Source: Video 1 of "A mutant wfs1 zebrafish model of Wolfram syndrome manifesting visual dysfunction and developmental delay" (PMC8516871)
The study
Wolfram syndrome is a human neurodegenerative disease, mostly caused by recessive mutations in WFS1, which encodes the endoplasmic reticulum protein Wolframin. Zebrafish have two orthologues, wfs1a and wfs1b. The authors study lines carrying a nonsense mutation in one or the other and compare them with wild-type AB fish in development, movement, vision and fertility.

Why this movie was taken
It is part of a test of early motor behaviour. A dish of about 15 embryos, each in its chorion, is filmed for about one minute through a stereomicroscope, with no applied stimulus. Age is about 24 h post-fertilisation. Bright field, greyscale, no fluorescent marker; one panel. The clock runs from 0 to 61.9 s; no scale bar. The three files presumably show wild type, wfs1a-/- and wfs1b-/-. No label gives the genotype here; file order suggests wild type, but this is unsure.

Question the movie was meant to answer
How often does each embryo make a spontaneous coiling movement (tail movement within the chorion) in one minute, for comparison between genotypes?

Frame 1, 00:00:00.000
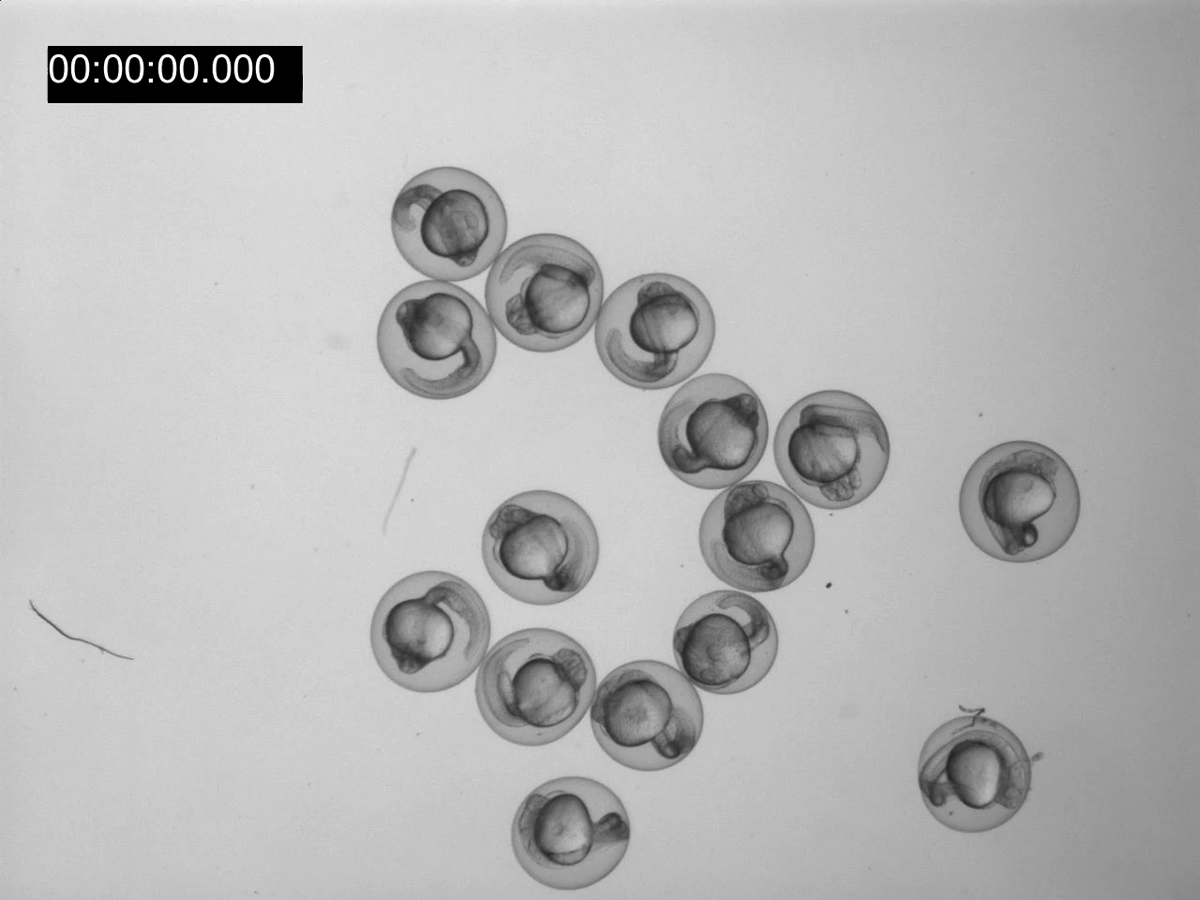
Fifteen zebrafish embryos lie in intact chorions, each with a round yolk, a head folded over it and a tail long enough to bend freely. At this age, known work shows that the young spinal cord drives movement largely by itself. Pacemaker-like interneurons, coupled by gap junctions, depolarise periodically and recruit motor neurons on one side. These neurons release acetylcholine onto the segmented trunk muscle, and that side contracts, swinging the tail in a coil that needs neither a stimulus nor the brain. Coiling peaks at about 19 h and becomes rarer by 24 h as chemical synapses are added, so long rests between brief bouts are expected.

The experiment counts these bouts to ask whether losing Wolframin, an ER protein linked to calcium handling and ER stress, alters early motor output. A changed rate could reflect circuit excitability, muscle function or simply developmental delay.

The embryos look similarly advanced and grossly normal: brain swellings are visible in several, and the trunks and tails curve along the chorion wall. Some tails bend sharply near the yolk, but in a single frame this could be a resting posture, a viewing angle or a coil in progress. Only later frames can reveal which embryos are active.

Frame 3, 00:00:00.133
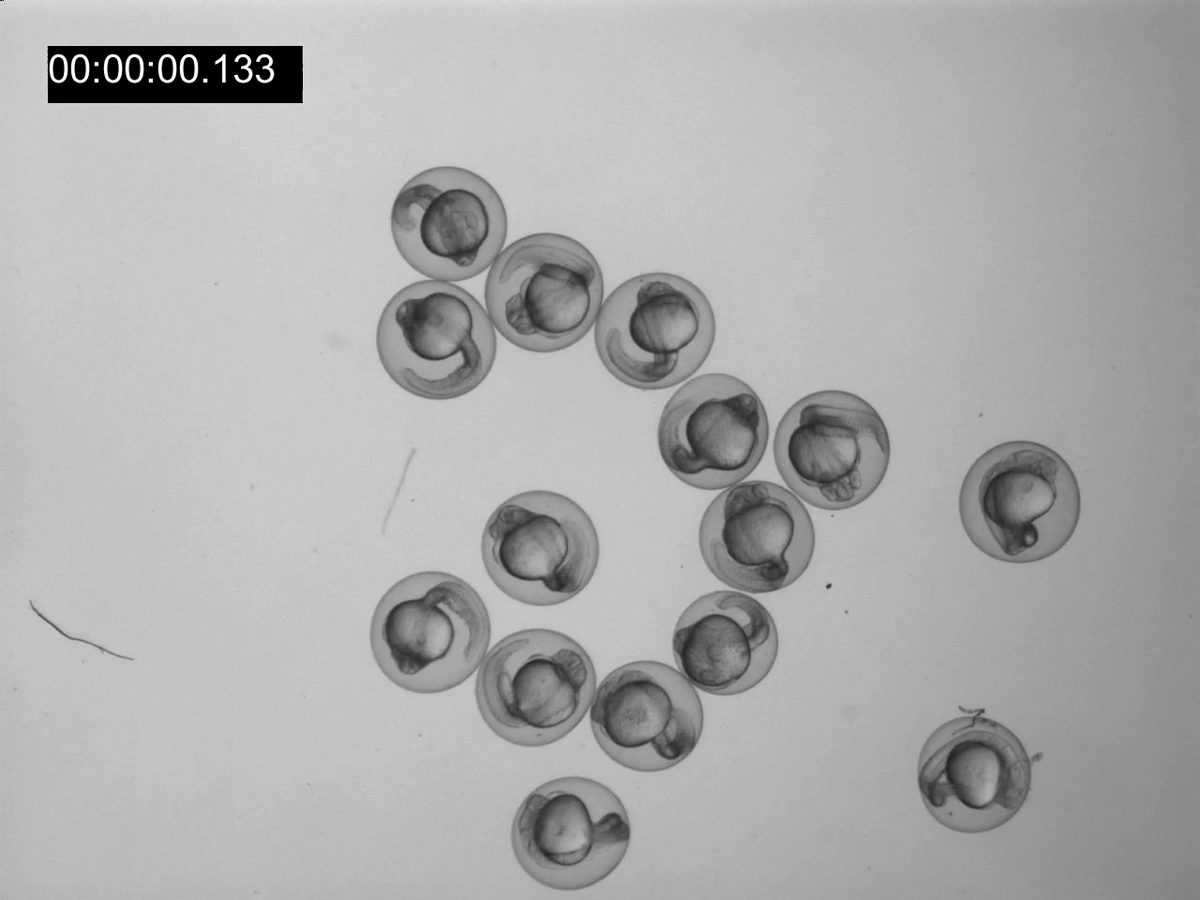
All fifteen embryos appear to be at rest: no trunk or tail changes its bend over these 133 ms, and the only displacement is a tiny shift shared by embryos and chorions alike. In other recordings of embryos this age, a coil takes roughly a second or less from contraction to relaxation, so a tail in full swing should have moved noticeably even in this short interval. The sharp bends near some yolks are therefore more likely resting postures, with the tail folded to fit the chorion or seen end-on, than coils in progress, although a brief hold at the peak of a coil cannot be excluded.

The spinal motor circuits are probably between bursts, with too little motor neuron firing to shorten the trunk muscle visibly. So brief a silence fits intermittent coiling and says nothing yet about its rate or the genotype.

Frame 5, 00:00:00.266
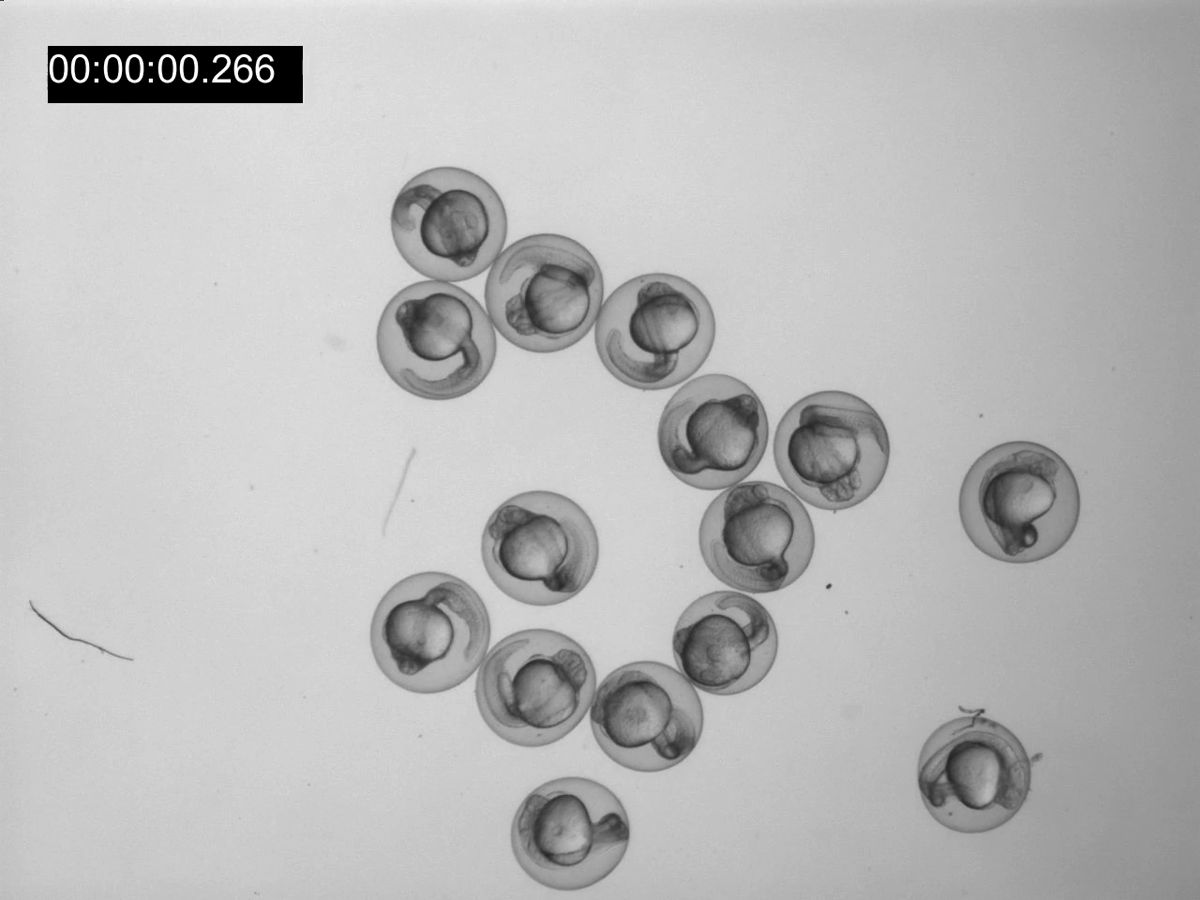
The embryos stay at rest: over another 133 ms no tail changes its bend, and each trunk keeps its place against its own yolk and chorion. The silence now spans about a quarter of a second in all fifteen. That makes it less likely that the sharply folded tails are coils held at their peak, since a contracted trunk would probably have begun to relax by now, so folded resting postures remain the better reading.

Because each embryo's spinal circuit fires on its own schedule and is active for only a small fraction of the time, a shared pause this short is expected by chance. It points neither to a common inhibitory signal nor to a motor defect.

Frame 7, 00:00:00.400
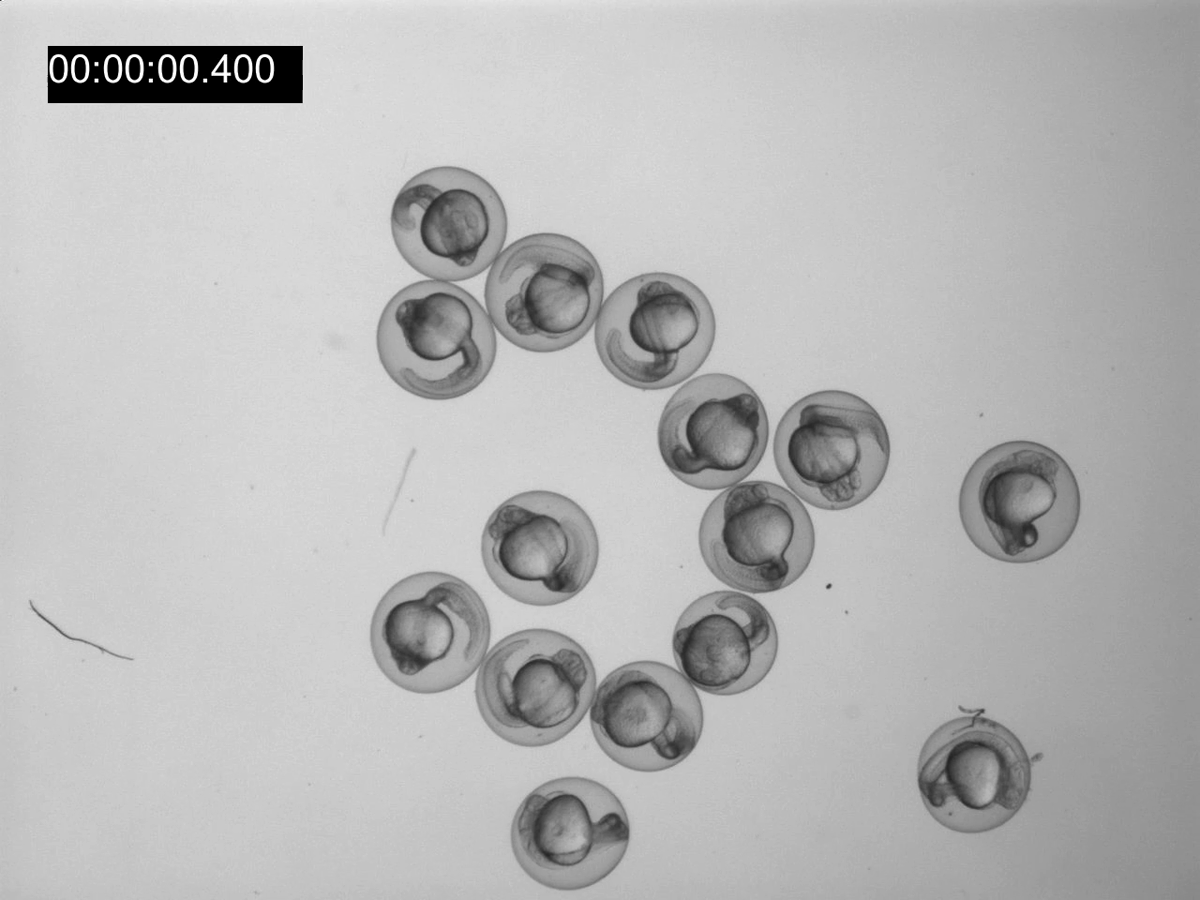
All fifteen embryos are still at rest at 0.4 s: no trunk shortens on one side, no tail tip slides along its chorion, and no embryo rotates around its yolk. Motor neuron drive to the trunk muscle therefore probably remains below what a visible contraction needs, although subthreshold pacemaker activity in the spinal cord would leave no trace in bright field.

The tails folded sharply beside the yolk have now kept the same bend in every frame, which further supports a resting posture imposed by the chorion over a sustained contraction. The pause is still far shorter than the rests of many seconds reported between coils at about 24 h, so it does not yet bear on coiling rate or on Wolframin function.

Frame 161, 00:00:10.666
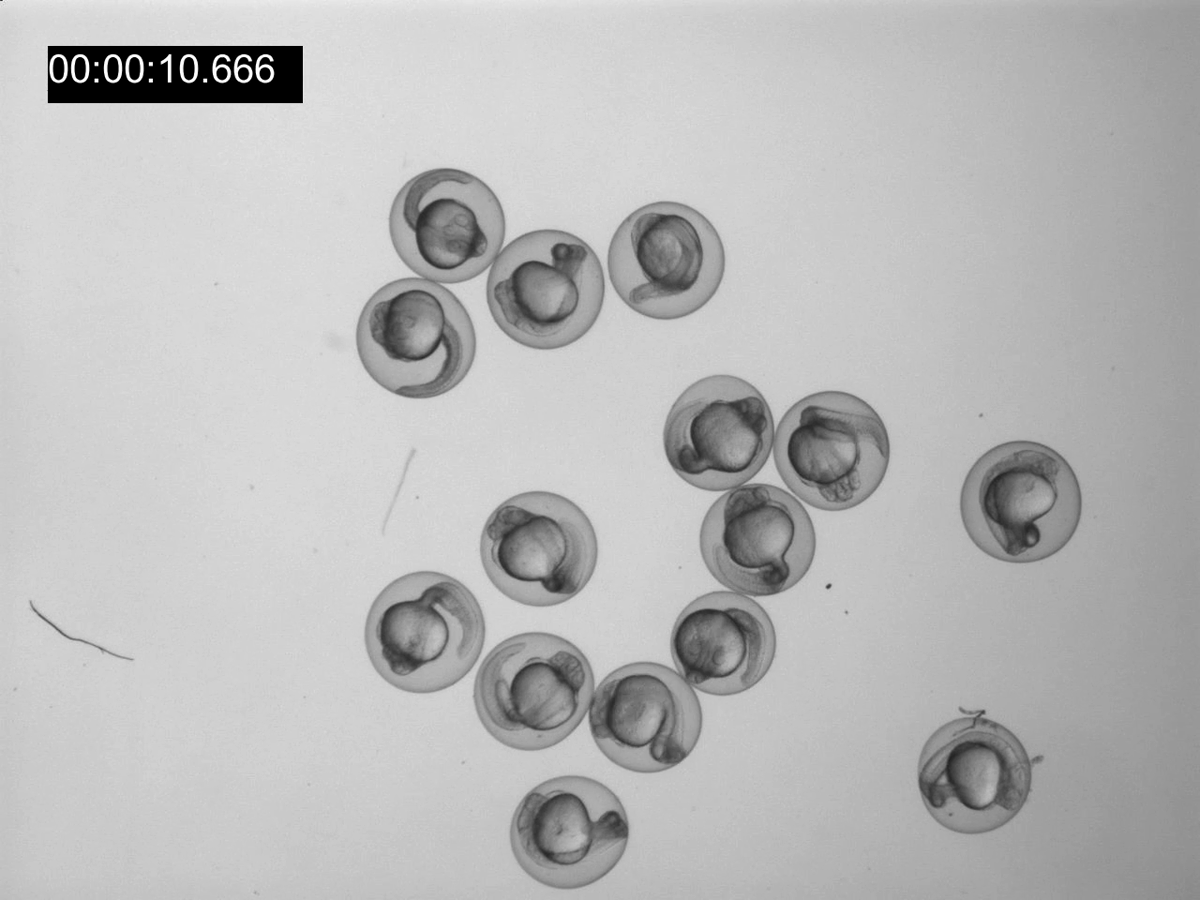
Spontaneous motor output is now evident: five of the fifteen embryos have coiled within about ten seconds. Three belong to the group farthest from the two isolated embryos. One folds its tail at 1.3 s and swings it out again at 8.7 s, a second swings its tail along the chorion at 2.7 s, and a third folds its tail at 7.1 s. The main swing of each takes about a second, which fits a brief burst of motor neuron firing and a trunk muscle twitch.

The fourth member of that group turns without a coil. Its chorion glides a little over half a diameter from its neighbours between about 4 and 10.7 s, and the whole embryo rolls slowly with it, with no abrupt bend. That is passive carriage, perhaps set off by a slight tremor of the dish at 4 to 5 s, so a new view of an embryo does not by itself prove muscle activity.

In the lower cluster, the embryo in the smallest chorion begins to coil at 9.7 s, swings its tail across by 10.4 s and settles along the wall. Its touching neighbour starts its own coil at 10.3 s and is still moving. Contact might have triggered it, but independent spinal circuits would also overlap sometimes.

The embryo that coiled at 7.1 s now holds its folded tail still, which supports folding as a resting posture.

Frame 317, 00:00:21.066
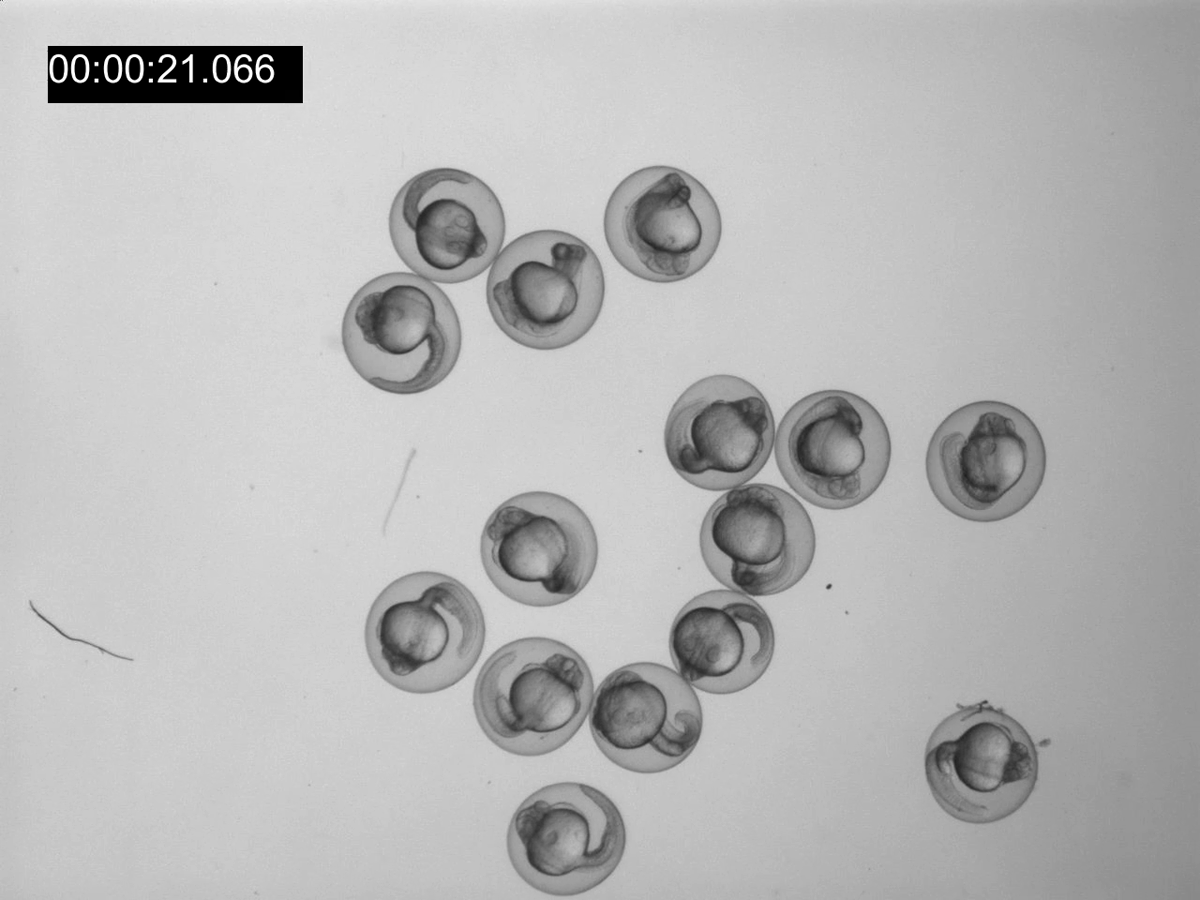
Spontaneous coiling has spread to most of the dish: eight embryos have started a bout since 10.7 s, seven of them for the first time among the bouts seen so far, so twelve of fifteen have now coiled. Starts bunch in time. The lowest embryo begins at 12.1 s, and both isolated embryos and two central-cluster embryos follow between 13.3 and 13.9 s. The isolated ones touch no neighbour, so contact cannot explain the bunching; with this many independent circuits, such a coincidence is expected now and then.

The fourth member of the original group, until now only carried by drift, coils at 16.3 s. One lower-cluster embryo makes a slower, weaker bend from about 18 s and returns almost to its old posture. Some bouts contain two bends within about a second, which could be successive contractions of the two sides; in other work, such double coils appear as glutamatergic inputs join the electrical network (PMC4179717).

The isolated embryo beside the central cluster is caught in its second bout. Between 20.7 and 21.1 s its folded tail swings out along the chorion while its body rolls. Its chorion began to travel with its first coil at 13.5 s but glided on for about six seconds at rest, so muscle may start such a journey while water movement or rolling prolongs it.

Three embryos, one of them lying alone inside the arc of chorions, have not yet coiled.

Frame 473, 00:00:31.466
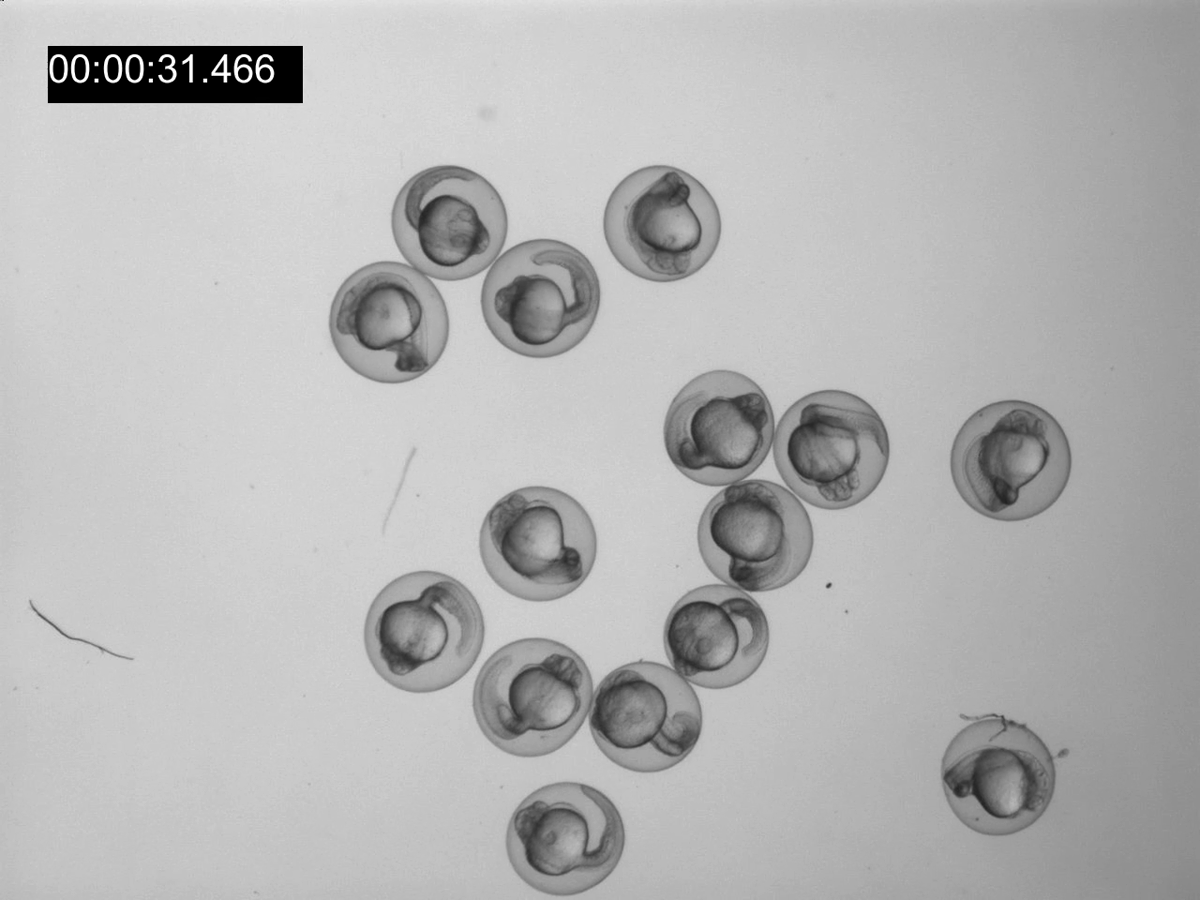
Individual embryos now show repeated motor bouts: seven have started at least one new bout since 21 s. The clearest repeats are in three neighbouring embryos of the original group. One folds its tail at 22.1 s and swings it out again at 28.9 s, ending in the posture it held before. The embryo touching it then folds its tail at 29.5 s, and the third swings its folded tail out at 29.9 s. This one-second sequence could reflect contact passed between chorions, but overlap of independent spinal bursts is as plausible.

The embryo alone inside the arc coils for the first time at 21.6 s. A central-cluster embryo coils at 24.3 s and regains the posture it had at the start of the movie. The debris-marked isolated embryo coils at 27.1 s, and the other isolated embryo finishes the bout begun at 20.7 s, after which its chorion drifts on. The lower cluster is quiet except for one embryo, which makes a second slow, weak bend at 22.3 s and returns.

All fifteen are still for the last 0.4 s, so these are resting postures left by finished coils. Two coils can cancel out in posture, so spaced frames undercount activity. Rests between successive bouts of one embryo range here from about 4 to 23 s, longer than the bouts themselves, as expected of circuits that burst briefly and then recover.

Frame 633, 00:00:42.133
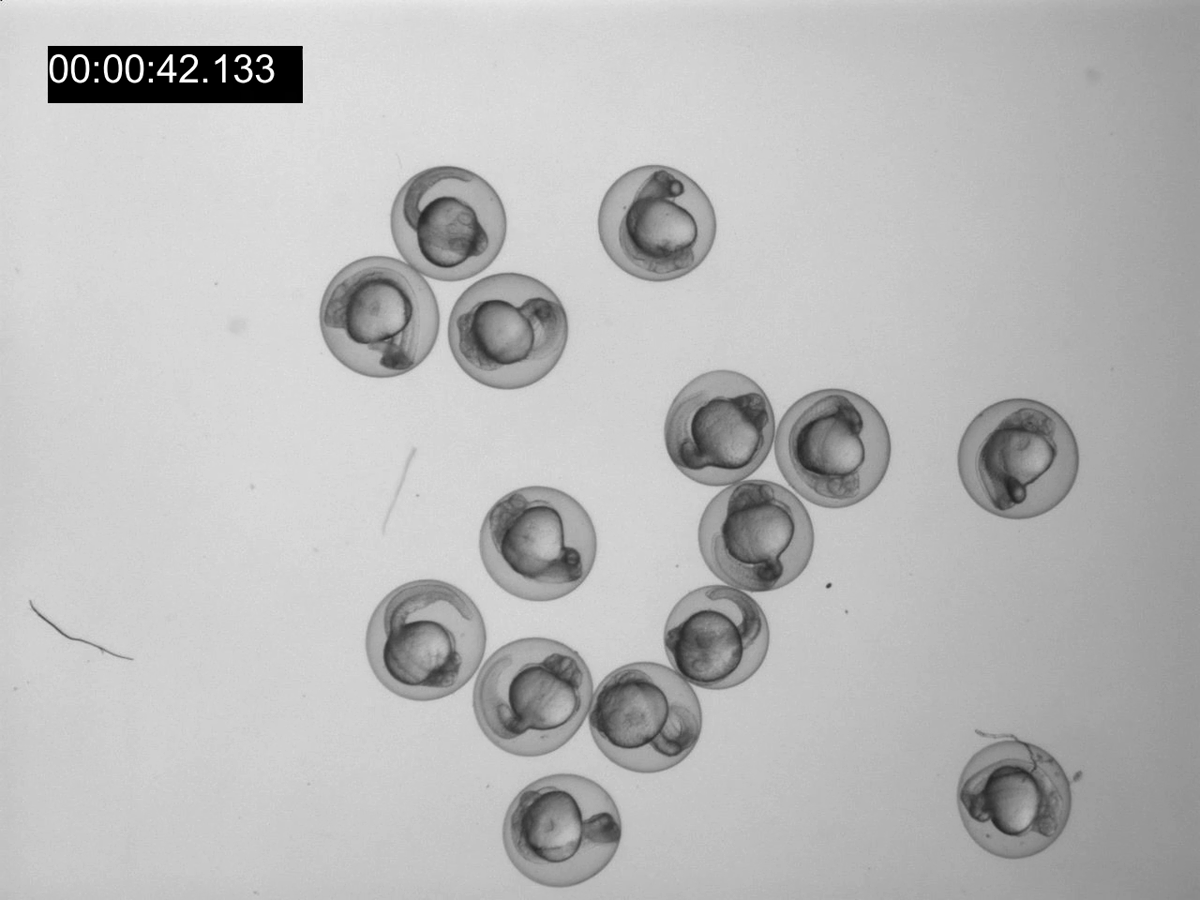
Spontaneous coiling has resumed in the lower cluster. One embryo there makes a double bout between 32.7 and 34.9 s that turns it far around its yolk and brings its head to the opposite side. The lowest embryo folds its tail at 33.3 s, and the embryo in the smallest chorion re-bends its tail at 34.0 s. The first of these had not coiled before, while the other two had rested about 20 s or more, so the earlier stillness was rest between bursts rather than failed spinal drive or muscle. These three chorions do not touch one another, so their near coincidence is probably chance.

Nine embryos coil in this interval. Two central-cluster embryos change posture, at 35.5 and 37.9 s. Three others, at 35.9, 39.9 and 40.0 s, bend briefly and settle almost where they began; a comparison of resting postures would miss them.

One embryo of the original group shows both passive and active change. From 31 to 37 s its chorion glides away from its neighbours and the whole embryo rolls slowly, so its extended tail comes to be seen end-on without a bout. It then coils at 38.1 and again at 39.3 s, only 1.2 s apart, perhaps a double coil.

Only one embryo, in the central cluster, has yet to coil. All are still over the final 0.4 s.

